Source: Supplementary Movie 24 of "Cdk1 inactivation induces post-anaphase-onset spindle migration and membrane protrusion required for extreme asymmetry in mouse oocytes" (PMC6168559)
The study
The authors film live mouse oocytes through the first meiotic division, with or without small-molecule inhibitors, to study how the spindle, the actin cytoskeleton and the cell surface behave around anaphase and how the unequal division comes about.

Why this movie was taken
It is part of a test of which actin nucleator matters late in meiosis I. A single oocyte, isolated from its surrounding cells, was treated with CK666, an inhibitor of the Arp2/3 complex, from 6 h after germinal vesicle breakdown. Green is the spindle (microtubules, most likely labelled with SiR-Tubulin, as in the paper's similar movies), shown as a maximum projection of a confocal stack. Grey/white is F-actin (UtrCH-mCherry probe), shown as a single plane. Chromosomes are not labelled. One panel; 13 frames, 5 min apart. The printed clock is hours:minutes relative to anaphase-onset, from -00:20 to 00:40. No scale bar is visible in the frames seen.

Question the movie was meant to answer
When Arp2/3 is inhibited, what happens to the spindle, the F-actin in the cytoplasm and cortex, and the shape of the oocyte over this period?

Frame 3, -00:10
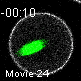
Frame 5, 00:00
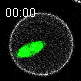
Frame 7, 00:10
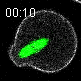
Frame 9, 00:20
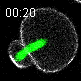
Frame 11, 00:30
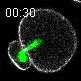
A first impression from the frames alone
Broad bleb-like bulge forms before the spindle enters it, then rebuilds its cortex. Seen: the cortex flattens beside the outer pole at 00:05. A broad bulge with faint, ragged F-actin and abrupt shoulders stands out at 00:10 while the outer pole is still near its base. The outline is smooth by 00:15, locally thick by 00:20, and the spindle's outer half is inside by then. Inference: cytoplasmic pressure may open a weak cortex that then admits the spindle, so the bulge might be a cause rather than only a result of outward spindle motion. A push carried through cytoplasm or actin ahead of the pole remains possible. The weak early cortex could be a consequence of CK666.

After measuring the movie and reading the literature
Egg surface bulges slightly ahead of spindle tip
In 2 of 5 mouse eggs that formed a polar-body bulge, one of them drug-treated, the bulging surface stood several micrometres ahead of the visible spindle tip before the spindle filled it; the actin on the bulge was no weaker than elsewhere, and whether the spindle was touching the surface in another plane was not tested.

The tests that would settle this, matched 3D imaging of membrane and spindle every few seconds and acute loss of myosin or spindle, cannot be run on these files. The mechanism is therefore untested.

A mouse oocyte makes a tiny polar body by pushing out a pocket of surface and placing half the spindle in it. The source paper argues that actin drives the spindle against the cortex and so makes the pocket. The first reader thought that, in one oocyte with Arp2/3 inhibited, a weak cortex bulged first and the spindle followed.

The order is partly there. From anaphase onset to 10 min the distance from outer pole to cortical actin rises from 5.6 to 8.4 px at the middle threshold and rises at all three; it falls to 1.9 by 25 min. The cap stays nearly still in the camera frame while both flanks sink 5-6 px by 10 min and 8-10 by 15 min. Two results limit this. The 10 min gap only regains its pre-anaphase value (7.8-8.6), and from -5 to 10 min pole and cortex advance almost equally (4.7 and 5.3 px).

The weak cortex is not there. At 10 min the cap carries as much actin as the far cortex (ratio 1.01) with no measured break. It doubles by 20 min, so thickening is real.

The gap opens in 2 of 5 protruding oocytes: this one and untreated Movie 3, where a thin membrane arc stands 7 px ahead of the pole. There, however, a thick inner outline lies beside the pole, so contact is possible. Movies 6, 21 and 25 do not show it. Movie 21 shows a ragged bulge without CK666. Cytochalasin D gives no bulge by eye.

Early outflow as the body draws back, followed by spindle entry, is my leading account, at about 40%. Contact in another plane (30%) and a push ahead of the visible tip (25%) remain. The paper's nocodazole data show that a sustained protrusion needs a spindle; 3 of 16 spindle-free oocytes bulged transiently.

The paper prints this bulge (Fig. 5d), shows an early brightfield pocket (Supp. Fig. 4a) and considers cortical weakening; I found no leading-pole gap measured. The nearest paper opened, PMC3690527, already suggests pressure-aided inflation in meiosis I. What is left is a timing detail in 2 of 5 oocytes.

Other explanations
1. Projection geometry (about 30%): the pole touches cortex in a plane not shown. For: F-actin is one plane and spindle a projection; Movie 3 has a thick inner outline beside the pole and a thin arc beyond it. Against: projected spindle length is steady (31.2, 30.8 px) while the gap rises from 00:05 to 00:10. Not excluded.

2. Spindle push transmitted ahead of the visible tip by actin or dim microtubules, the paper's model (about 25%). For: spindle and cytoplasmic F-actin are required; in Movies 6 and 25 the pole stays within about 1-3.5 px of cortex; in the main movie cortex and pole advance equally from -00:05 to 00:10. Against: the cortex outruns the pole from 00:00 to 00:10, and no dense actin is seen between them.

3. CK666 alone (about 3%). For: CK666 lowers polar cortical thickness (Fig. 5e). Against: Movie 3 is untreated; ragged bulge also in Movie 21.

4. Drift or display artefact (about 2%). Against: neighbour shift 0.9 px or less, a weak test from a clipped patch.

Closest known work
Nearest: PMC3690527 (opened, passages), mouse meiosis I: first polar body forms without functional Cdc42/N-WASP, and the authors suggest inflation may be helped by hydrostatic pressure from actomyosin contractility in anaphase. Same idea, same division. Differs: no pole-to-surface timing in passages read. What is left as new is only that timing, in 2 of 5 oocytes.

PMC3179692 (opened, passages), mouse meiosis II: cap protrusion persists in nocodazole and is blocked by blebbistatin, ML-7 and BAPTA. Same: bulge separable from spindle. Differs: meiosis II, parallel spindle.

PMC6168559 (source, opened): same oocyte, explained as spindle push; the gap not measured in what was read.

PMC7341875 (abstract only): post-anaphase spindle migration 'induces membrane protrusion'; opposite order. PMC7571700, PMC10569601 (abstracts only): C. elegans cortical contractility in polar body extrusion.

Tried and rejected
Mask-edge segmentation and circle fit: clock and label text inflate the mask in frames 1-3 and the circle fits poorly once flanks sink; replaced by ridge profiles and polar tracing. The weak-cortex claim was tested against far cortex and rejected at this resolution. Off-axis FWHM at the shoulders was not used as thickness (line crossed obliquely). Movie 25 at 00:00 is unstable across thresholds and not used. Movie 3 was measured with one spindle mask and one 4 px-wide profile, so without a threshold check. Movie 23's numbers were truncated; by eye only. My first draft dated the gap from 00:00 only and gave rival likelihoods that summed above 100%; both corrected after comparing with the pre-anaphase gap.

